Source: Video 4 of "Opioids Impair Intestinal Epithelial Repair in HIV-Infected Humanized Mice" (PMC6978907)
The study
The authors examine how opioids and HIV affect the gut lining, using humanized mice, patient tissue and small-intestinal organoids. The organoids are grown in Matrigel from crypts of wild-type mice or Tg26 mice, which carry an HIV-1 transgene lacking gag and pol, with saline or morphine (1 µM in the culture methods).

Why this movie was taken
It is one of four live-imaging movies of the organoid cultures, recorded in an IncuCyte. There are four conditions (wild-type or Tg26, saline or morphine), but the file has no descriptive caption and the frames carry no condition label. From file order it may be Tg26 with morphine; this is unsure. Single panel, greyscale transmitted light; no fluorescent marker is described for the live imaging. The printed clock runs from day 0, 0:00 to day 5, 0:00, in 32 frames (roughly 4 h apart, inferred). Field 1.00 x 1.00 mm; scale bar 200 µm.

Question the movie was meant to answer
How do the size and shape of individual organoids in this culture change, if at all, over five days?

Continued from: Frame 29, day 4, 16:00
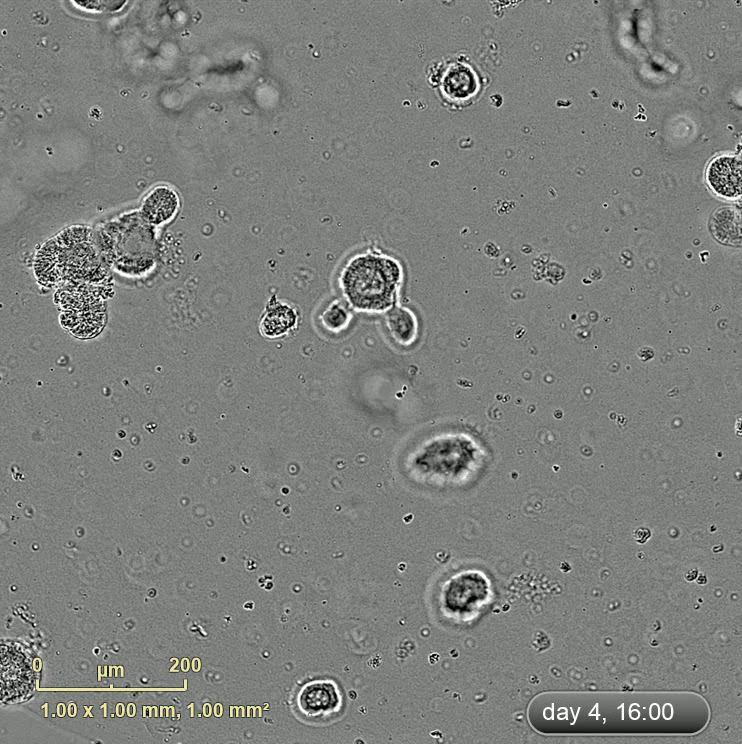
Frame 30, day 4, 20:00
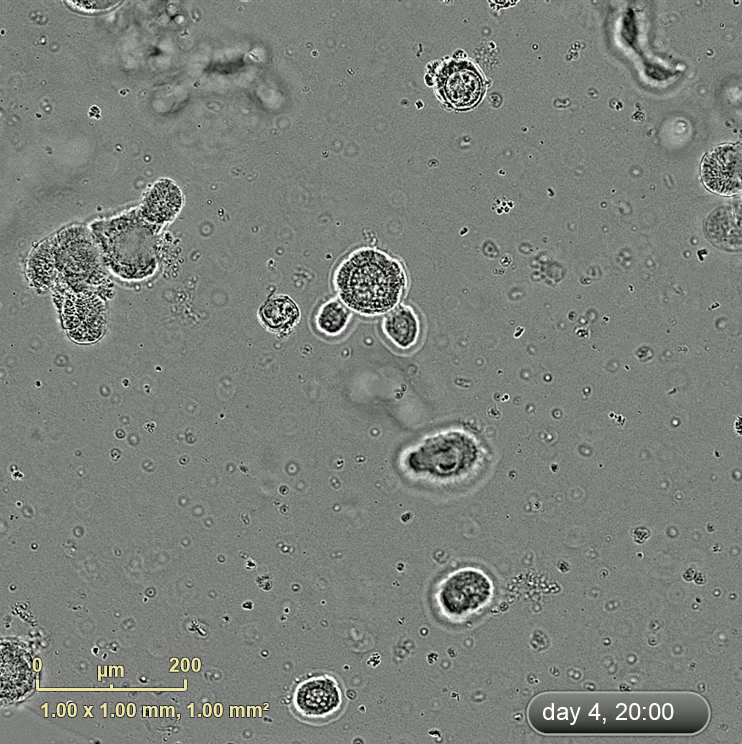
The main organoid is enlarging body and crypt-like buds together. The body reaches about 87 µm across, up from about 82 µm at 12:00, confirming that the last apparent drop was defocus. A thick wall now encircles a granular centre, consistent with a lumen collecting fluid and shed cells. The longer bud is now about 57 by 41 µm with a paler core that may be its own lumen, and the other stays near 42 µm; both keep tight necks. Division in the crypts with fluid filling the body would account for this.

The upper touching organoid extends its bud about 5–8 µm farther from the body, and the dome looks slightly larger. Its shoulder cleft is shallower, so no neck tightening is established. The body's far edge runs straight to a corner, suggesting tension. Its left neighbour bulges outward on its far side and keeps a rounded lower lobe, favouring multiple buds.

The slit-lumen organoid has lost the spike it had kept since day 3. A blunt knob about 30 µm wide now protrudes from its opposite end, so the spike was probably not a bud and the knob is the better candidate. The sphere near the upper edge shows a concentric wall around a granular centre, consistent with a lumen. The small neighbour rounds up again, near 55 µm, around folded contents. This supports a recovering cyst, though vacuolated, dying cells remain possible.

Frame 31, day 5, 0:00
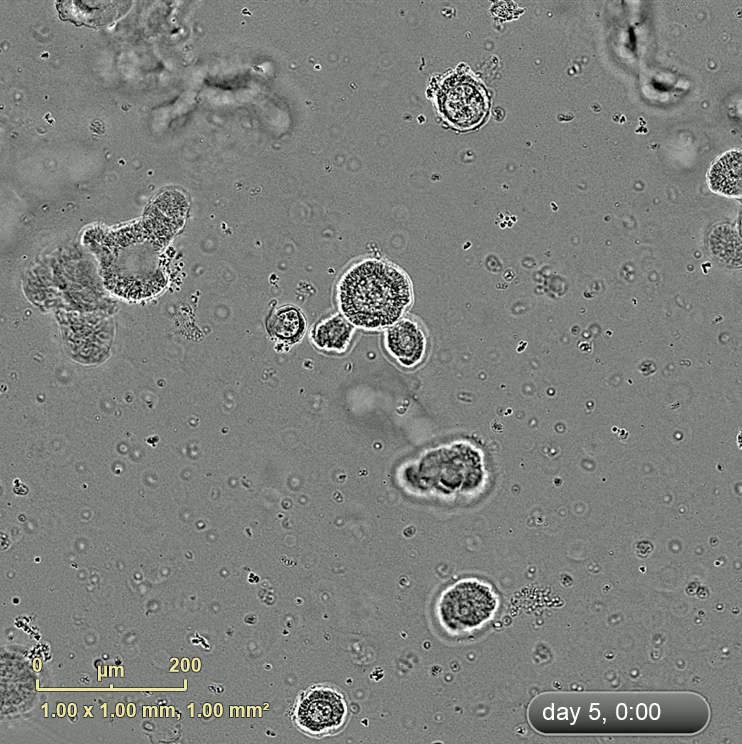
The upper touching organoid is patterning a second crypt-like domain as its first bud lengthens. The corner I attributed to wall tension is now a rounded lobe about 25–30 µm across, so it was more likely an emerging bud. The first bud now joins the body as a thick finger, its broad base arguing further against sustained neck tightening. Local division and wall folding probably drive both, though sharper focus reveals some of this shape.

The main organoid keeps growing in all its parts: its body reaches about 92 µm, its longer bud about 60 by 46 µm and its shorter bud about 50 µm. Its radially striated wall suggests columnar epithelium around granular contents. The shorter bud becomes angular and blunter, perhaps through uneven tension or early branching. The slit-lumen organoid keeps its blunt knob, strengthening that bud. The small neighbour, near 50 µm, regains a smooth rim around coarse granules; a cyst holding dead cells fits, but viability stays uncertain.

Over five days, then, some organoids progressed from closed spheres to lumen-bearing, budded epithelium. These include at least two outside the focal plane, one now with an arm on either side. Others grew several-fold in width but stayed round. This well alone cannot reveal a Tg26 or morphine effect.

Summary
Intestinal epithelium in this culture rebuilds itself by sealing into hollow cysts, growing, and then folding out crypt-like buds. In such cultures generally, stem cells supply new cells, Paneth cells pattern buds, and fluid secretion inflates the lumen; no marker shows these here. During day 0, fragments rounded up and left debris outside. One sphere of about 35 µm became a layered cyst of about 60 µm by day 2, 0:00. It broke symmetry at day 3, 0:00 and carried two necked buds by day 3, 12:00. Through day 4 both buds and body enlarged, the buds proportionally more; by day 5 the organoid spanned about 150 µm.

The upper of two larger touching organoids began a bud at day 3, 8:00 and gained a second lobe by day 5. Its neighbour became multilobed while shedding cells. At least two organoids outside the focal plane also budded. Other spheres grew but stayed mostly round. One tiny founder repeatedly changed shape beside an older, unrelated granular body; it grew, but its viability stayed uncertain.

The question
The movie answers this clearly for the main organoid and partly for the culture. The main organoid changed from a 35 µm sphere to a 60 µm cyst, then a two-budded organoid about 115 µm and finally 150 µm across (days 0, 0:00; 2, 4:00; 3, 12:00; 5, 0:00). The upper touching organoid widened from about 56 to 85 µm between days 0, 16:00 and 2, 12:00, then budded from day 3, 8:00. The upper-edge sphere grew from about 30 to 75 µm without clear buds. The slit-lumen organoid elongated; it lost an early spike and formed a blunt knob at the opposite end from day 4, 20:00, probably one bud. Focus limits exact sizes and wall detail. An unconfirmed condition and no matched comparison well mean that neither a Tg26 nor a morphine effect can be judged.

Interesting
1. Young spheres travel far. Four shift by roughly 55–80 µm while nearby particles stay within about 5 µm, mostly before day 3, 12:00, with little movement later. That is slower on average than the 10–20 µm/h reported for about one in ten chicken intestinal organoids in Matrigel [PMC6514079]. Integrin-driven motility that fades as epithelium matures could explain this. I am fairly sure of the displacement, unsure of the mechanism. Embedded beads and integrin or myosin inhibition would separate active traction from gel yielding.

2. Very small founders may make cysts. The lowest organoid appears to trace to a body about 15 µm wide, reaching about 70 µm by day 5; the main organoid's small neighbour goes from about 16 to 50 µm. One or a few stem cells could suffice. I am moderately sure of the tracing; sorted, lineage-labelled single cells imaged more often would test it.

3. Buds outgrow the body after budding. From day 3, 12:00 to day 5 the main body widens from about 76 to 92 µm, less than half again in area, while each bud gains at least half again, one going from about 37 µm across to 60 by 46 µm. Crypt division may lead, with lumen fluid adding to the body. In other organoids, inflating the lumen after budding hardly opens the crypts [PMC11999871]. I am fairly confident of the difference, less of its cause. EdU, a lumen dye, and CFTR or myosin inhibition could distinguish division, fluid and stiffness.

